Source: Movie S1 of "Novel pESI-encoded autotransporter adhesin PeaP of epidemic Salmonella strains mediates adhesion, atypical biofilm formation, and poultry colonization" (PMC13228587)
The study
The authors examine SIN strains carrying the megaplasmid pESI and test what a pESI-encoded predicted outer-membrane autotransporter protein, PeaP, does in the bacteria.

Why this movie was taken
It is part of the single-cell motility analysis. Live, unlabelled bacteria are filmed by transmitted light (40x objective; caption says brightfield with DIC), so there are no fluorescent markers. For this assay the methods describe growth in LB at 37 °C, dilution in PBS and immediate imaging in chambered slides. Sections labelled in the frames follow one another: S. Typhimurium wild type (STM), SIN 119944 wild type (pESI-positive), SIN ΔflhDC (lacking the flagellar master regulator) and SIN ΔpeaP (lacking PeaP). STM is first and SIN ΔpeaP last; the order of the middle two is assumed from the caption. Each sequence covers about 60 s, with the time in seconds printed at upper right; the clock presumably restarts for each section. Scale bar 20 µm.

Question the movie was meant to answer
How do individual bacteria of each strain move, if at all, and how do the strains compare?

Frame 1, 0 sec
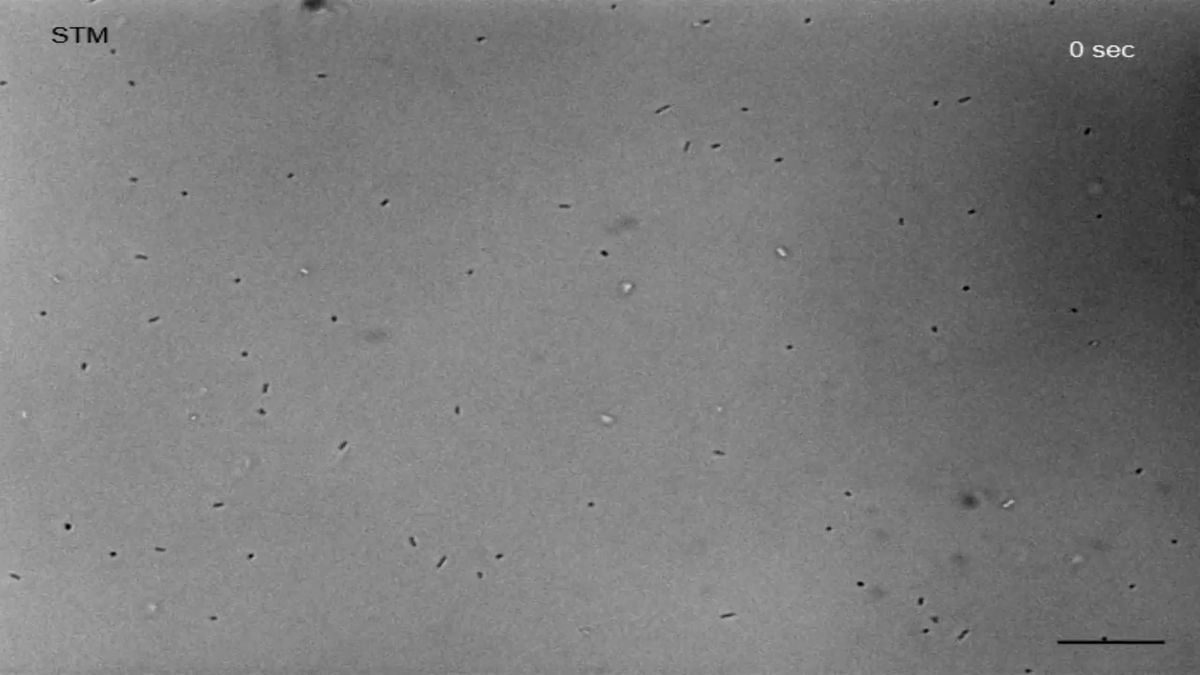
The wild-type *S.* Typhimurium cells filmed first are the flagellated reference against which the Infantis strains will be judged. *Salmonella* typically carries several flagella around its body, each a long filament turned by a rotary motor in the envelope that runs on the proton motive force. Counterclockwise rotation bundles the filaments and drives a run; clockwise switching, set by CheY-P, breaks the bundle and causes a tumble. FlhDC sits atop the gene hierarchy that builds this machinery, so ΔflhDC should show what remains when only Brownian motion and drift act. ΔpeaP asks whether a pESI-encoded predicted surface protein alters swimming, perhaps by affecting flagella, drag or adhesion. In nutrient-poor PBS the cells should hardly grow over a minute, so any displacement is behaviour or physics.

Here the cells are well separated, mostly single rods about 2–3 µm long, so neighbours should rarely hinder one another. Many appear as short dots, probably rods tilted or standing on end, and bright-centred, defocused cells lie at other depths, so the population occupies a layer of fluid as well as the focal plane. The flagella are too thin to see, and one frame cannot tell swimmers from drifting or attached cells.

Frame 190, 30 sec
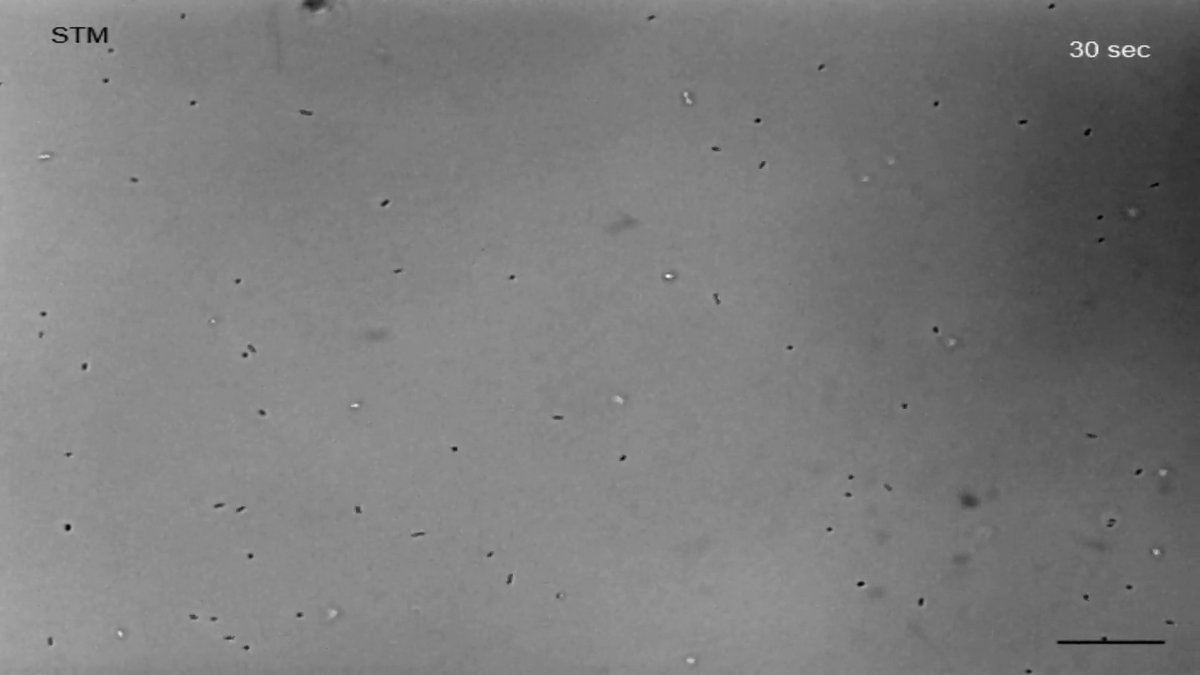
More than half of the wild-type *S.* Typhimurium in view are swimming under flagellar power, while about 25 of some 60 in-focus cells are held at the glass. Free rods can be followed from one half-second to the next along fairly straight paths at a median of about 17 µm/s, and the minority that stay loose and unpropelled do not travel with them. *Salmonella* elsewhere is reported at about 30 µm/s on glass [PMC3406100]; half-second chords and movement in depth make the speed here a lower limit.

The swimmers head in all directions at once, which bulk flow cannot do. Two out-of-focus cells near the middle wander only about 4–8 µm in 30 s, roughly what Brownian motion allows a free rod without propulsion.

Many held cells are dots, which suggests rods fixed by one pole, and one in the upper middle keeps changing orientation around its spot, as a tethered rod would. Attachment is not wholly static. One swimmer stops in the upper middle within the first half-second and is still there at 30 s, while a cell held at lower right lets go at about 22–23 s and moves off. Flagella or fimbriae could provide the hold, though neither is visible.

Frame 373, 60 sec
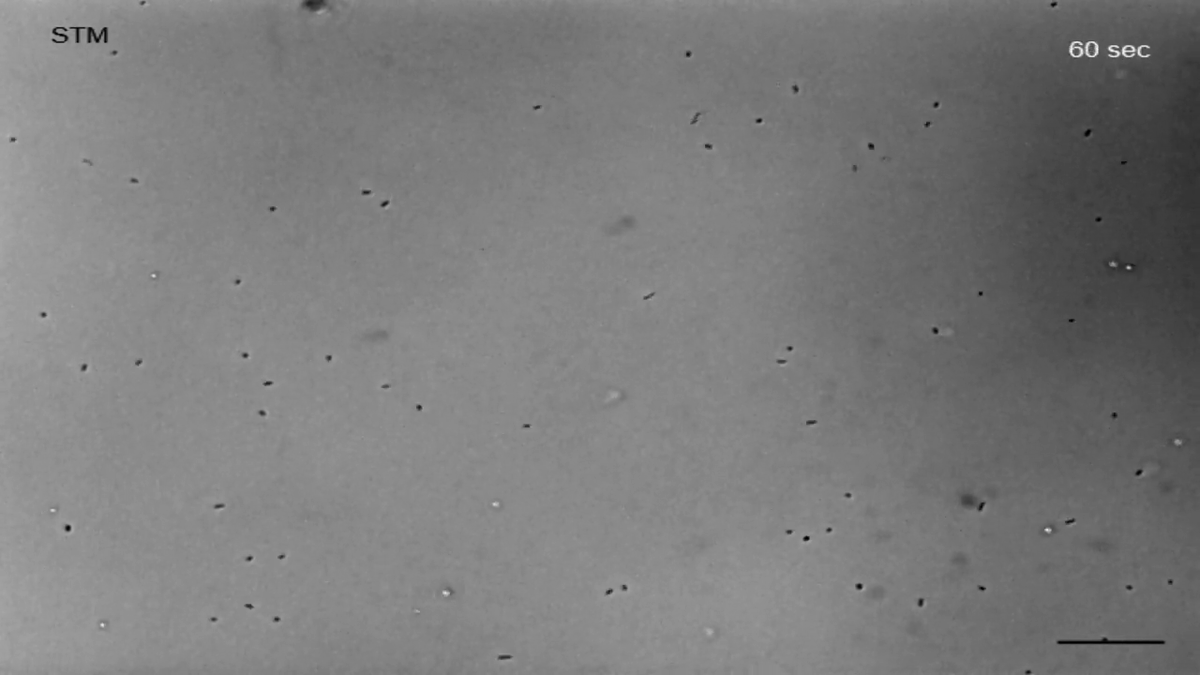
Wild-type *S.* Typhimurium keep swimming to 60 s with no sign of tiring: the median speed is about 16 µm/s, against about 17 µm/s earlier, and roughly as many free cells are in the focal layer as before. Swimmers therefore enter the layer about as fast as they leave. In PBS, their motors are probably running on proton motive force maintained by respiring stored or carried-over nutrients.

About 25 cells hold their places throughout, so most attachment is firm on this timescale, and the cell that settled earlier remains. At the edges of that fixed set, cells still exchange with the fluid. One rod that stopped near 29 s stays about 10 s and then swims off at roughly 15 µm/s, so its hold was brief and its motors still worked. Another slows from about 6 µm/s, settles in the upper middle at about 44 s and is still there at 60 s. Swimming thus brings cells to the surface, but only some contacts last.

A third group stays loose. Two bright, defocused cells in the upper middle wander about 4–5 µm and end as dark, focused rods. They probably drifted into the focal plane by Brownian motion, perhaps helped by sedimentation. Swimming, loose and anchored cells thus coexist, making the fraction that swims the useful comparison between strains.

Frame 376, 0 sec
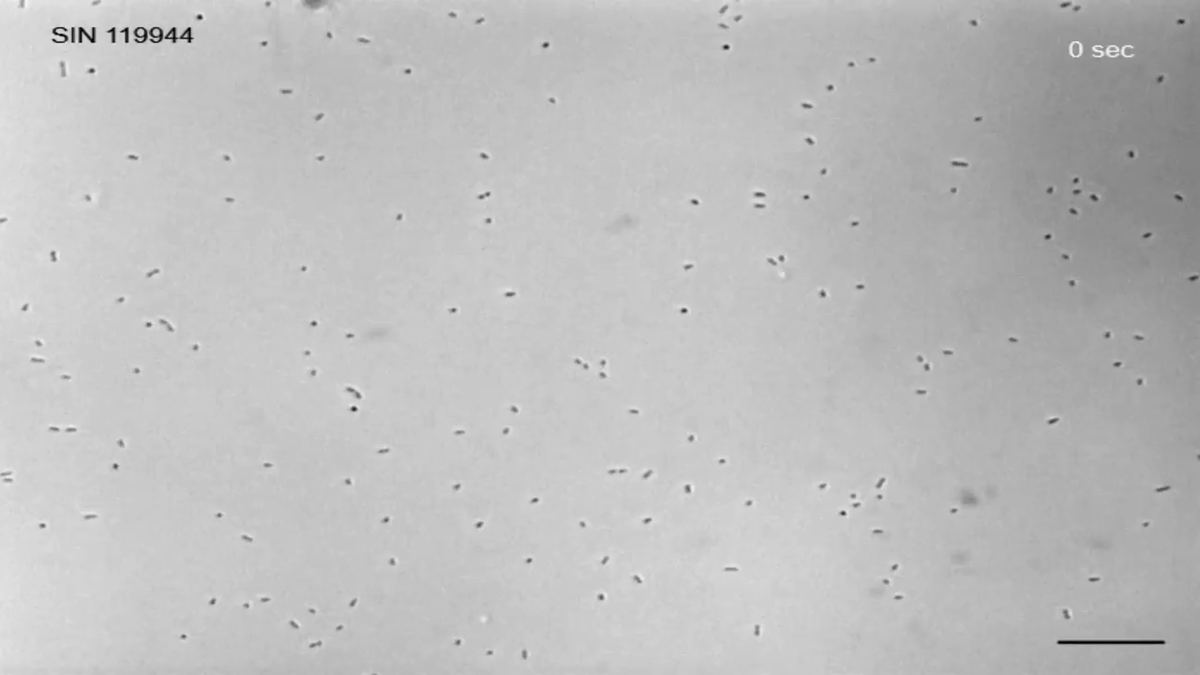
The subject is now a different population: *S.* Infantis 119944, the pESI-positive wild type and the parent against which ΔflhDC and ΔpeaP should be read. With an intact FlhDC it should build flagella, but one frame cannot show whether they are turning.

About 160 cells are in focus, some two and a half times as many as in the *S.* Typhimurium field, and very few are bright and defocused, so these bacteria lie mostly in one thin layer. They may have settled near the glass, or the focus and dilution may simply differ, so the density says nothing yet about motility or adhesion. More cells lie flat as recognisable rods, and several sit end to end in pairs, probably recent divisions carried over from LB growth.

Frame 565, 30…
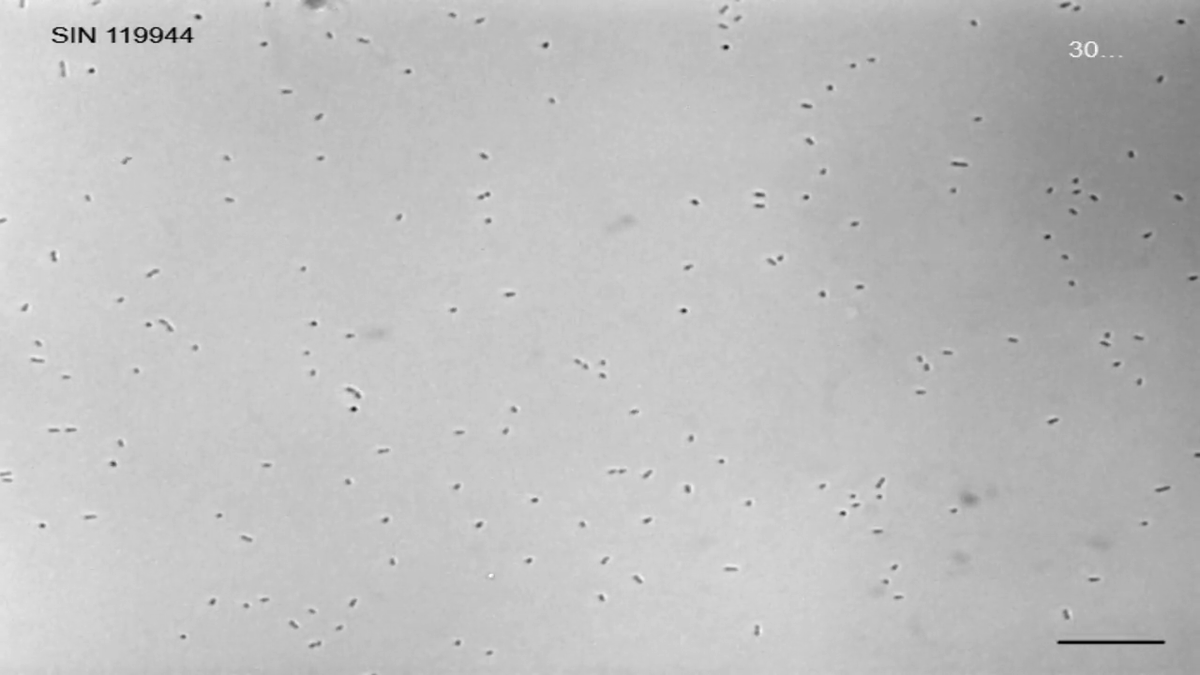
Nearly all *S.* Infantis 119944 cells are held at a surface, in contrast to the constantly exchanging *S.* Typhimurium population, but the few free ones show that this strain can swim. About 157 of 159 cells keep position for 30 s. A free but non-swimming rod would wander several micrometres by Brownian motion in that time, so lack of propulsion alone cannot explain this, and the thin layer is mainly attached cells. pESI encodes two fimbriae, Ipf and Klf [PMC5560535], that could contribute, but differences in the glass, focal depth or settling time could too.

One rod at upper left stays near one spot while flipping between flat and nearly end-on, sometimes within half a second, as expected of a cell tethered at one pole. Brownian torque or a turning flagellum could drive it.

Swimmers pass among the anchored cells. One appears at upper left near 11 s, dithers within a few micrometres, then runs off at about 20 µm/s from 15 s; a second crosses its path at a similar speed, and a third passes along the top near 27 s. On the right, a slower cell advances at about 5–6 µm/s, reverses, slows to Brownian-like wandering and lodges beside an anchored neighbour by 25 s, where it stays. Flagellar propulsion therefore works in at least some parent cells, and a moving cell can still join the layer.

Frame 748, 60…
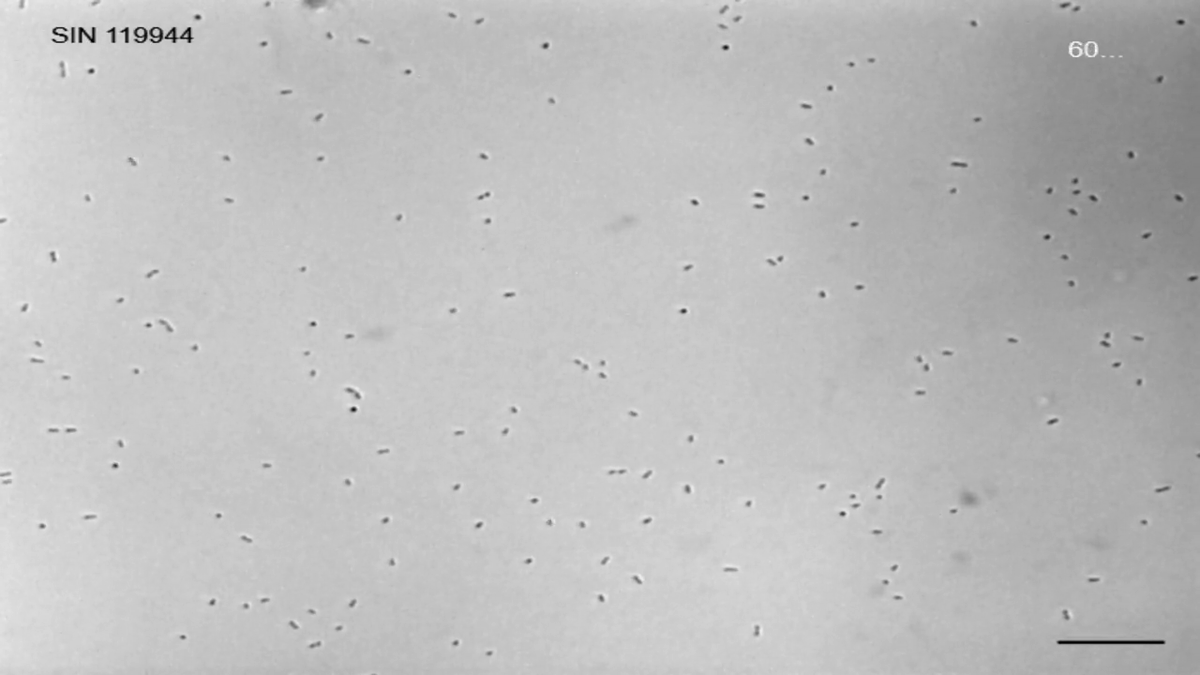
*S.* Infantis 119944 cells stay anchored, with no clear gain or loss in the layer, while individual swimmers keep passing through it. Four rods cross the field between about 33 and 52 s at roughly 22–28 µm/s, in different directions, and none stops. So the parent builds working flagella and swims at least as fast as the *S.* Typhimurium filmed here. What sets it apart is that only a handful of cells in about 160 are free to do so. The anchored cells hold tightly: nine in ten shift by less than 0.05 µm between half-seconds.

The tethered rod at upper left keeps swinging within about 1–2 µm of one spot. A hold at one pole that leaves the body free would explain this, but half-second sampling cannot separate motor-driven turning from Brownian torque.

A defocused body, probably a cell above the layer, travels about 40 µm in 30 s, but unevenly: it pauses near 40–45 s, then moves at almost 3 µm/s. A loose cell in the lower middle does not share this advance and is still wandering a few micrometres at 60 s, in and out of focus, so it has not attached. Feeble self-propulsion or flow limited to one depth could move the body; a steady current through the field is less likely.

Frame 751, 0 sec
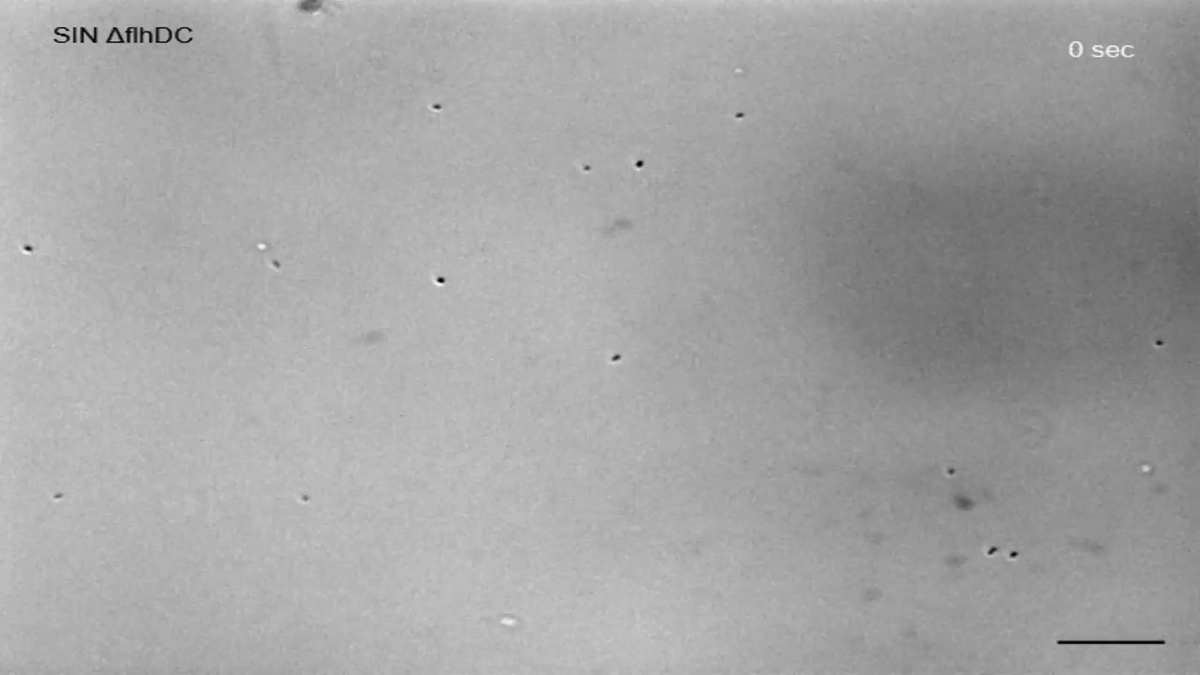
The cells are now *S.* Infantis ΔflhDC, which should lack the whole swimming apparatus. FlhD₄C₂ normally switches on the hook and basal-body genes and the sigma factor FliA, which in turn drives the late genes for flagellin, motor force and chemotaxis. Without it, there should be no filament to turn and no runs.

Only about 14 cells are in focus, against well over a hundred in the parent, with a few bright ones probably at other depths. Most look like dots or short, tilted rods, so few seem to lie flat as the parent's attached cells did. Cells without flagella would reach the glass only by sinking and diffusing, and would lack flagella as a possible hold, which could explain the sparse layer. A different dilution, focal depth or settling time could do the same.

One frame cannot show immobility. Free cells should wander several micrometres in 30 s, whereas anchored ones should stay put.

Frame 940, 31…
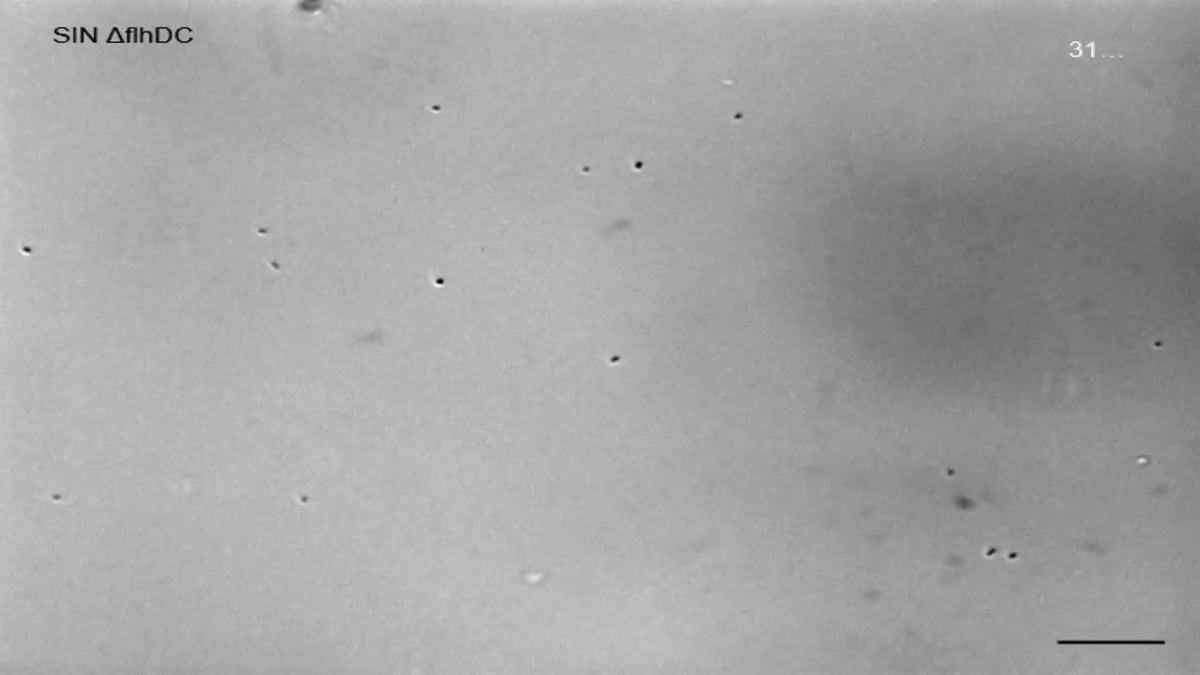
No *S.* Infantis ΔflhDC cell visibly swims over these 31 s, as expected without flagella. Every cell seen wandering stays traceable, and none crosses the field. One defocused cell near the top moves back and forth by several micrometres and ends only about 3 µm from its start, a Brownian-like path.

The lower bright cell covers about 9 µm, still compatible with diffusion. A very blurred body at right shifts by a similar amount in a similar direction, so weak flow at those depths may add to it.

The 14 focused cells stay put, apart from a slight shift shared by the whole field. These anchored cells weaken my earlier suggestion about the sparse layer: flagella are not required to hold this strain in place. Fimbriae or other surface molecules could do so, although flagella may still increase contact. A bright cell at left comes into focus by about 21 s and then barely moves, perhaps a passive arrival by sinking and diffusion.

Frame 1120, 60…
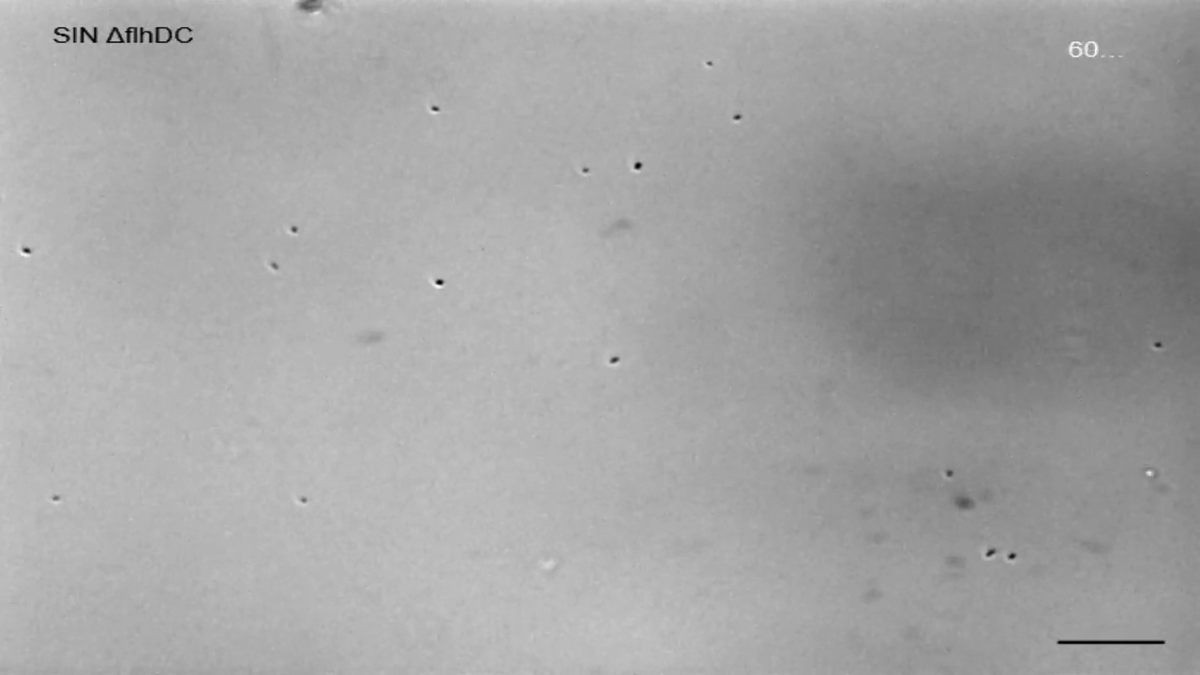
No *S.* Infantis ΔflhDC cell swims over the rest of the minute. Loose cells only jitter and turn, as thermal motion would make them do, while 14 attached cells stay put. The upper cell wanders back and forth, ends about 5 µm away and sinks or diffuses into focus. The lower bright cell moves about 4 µm, and the bright cell at far right reverses course, both changing orientation as they go. Their displacements share no direction, which weakens my earlier suggestion of flow. Loose cells that can be followed through the minute spread at about 0.2–0.5 µm²/s, the range expected of a rod this size moved by Brownian motion alone.

The recent arrival at left has not attached for good. It travels about 7 µm between 35 and 50 s, then barely moves to 60 s. It may be diffusing near the glass with brief, weak contacts.

This fits loss of FlhDC-dependent propulsion with adhesion retained. *S.* Typhimurium provides a clear contrast, and so do the parent's few swimmers, which crossed the field at about 20 µm/s or more, though with so few free cells in both Infantis fields the comparison rests on small numbers. Paralysed or dead cells could look the same, so immobility alone does not prove that flagella are absent.

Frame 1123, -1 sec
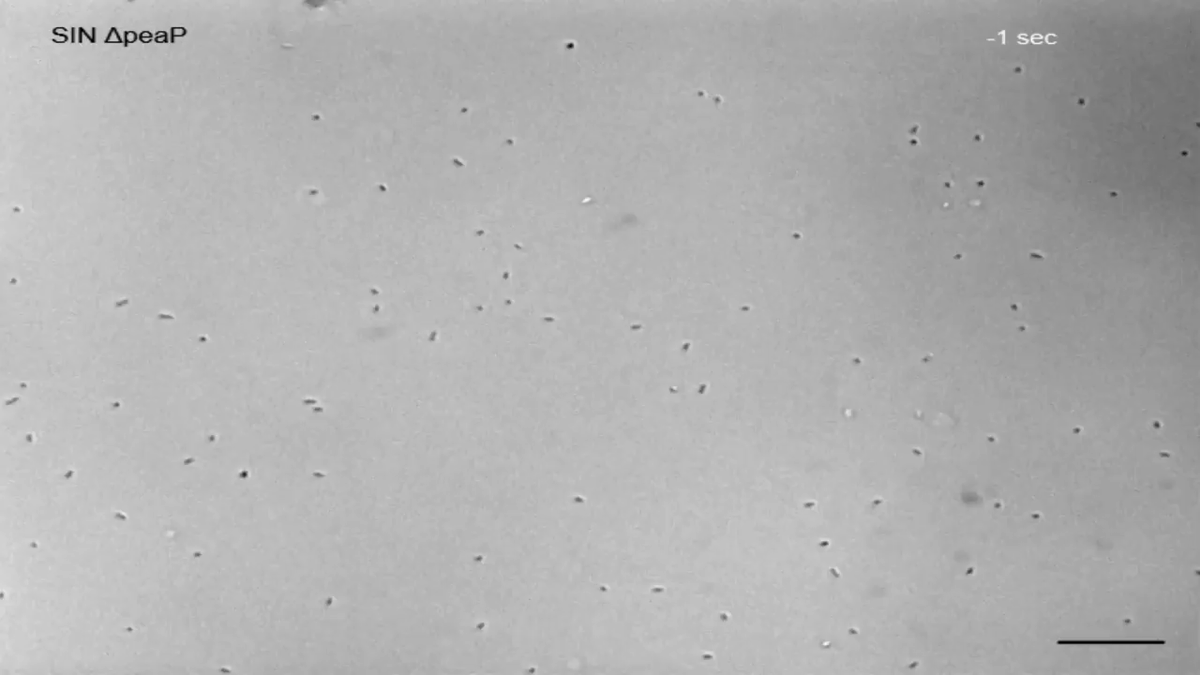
The population is now *S.* Infantis ΔpeaP, which lacks PeaP but should keep FlhDC and so should still build flagella. Autotransporters generally cross the inner membrane through Sec, then anchor a β-barrel in the outer membrane with help from the BAM machinery and expose a passenger domain outside. Losing PeaP could therefore change how cells stick to glass or to each other, or could affect flagellar output indirectly through envelope stress. These are guesses, since its role is what the study is testing.

About 85 cells are in focus, far more than in ΔflhDC but fewer than in the parent. Flat rods mix with many dots, probably tilted or end-on cells, and several bright, defocused cells probably lie at other depths. Most cells are single, with only a few close pairs and no large clumps. The intermediate density could reflect dilution or settling as easily as altered adhesion.

If PeaP supports the parent's attachment, more cells should exchange or wander here; if it is dispensable, most should stay anchored.

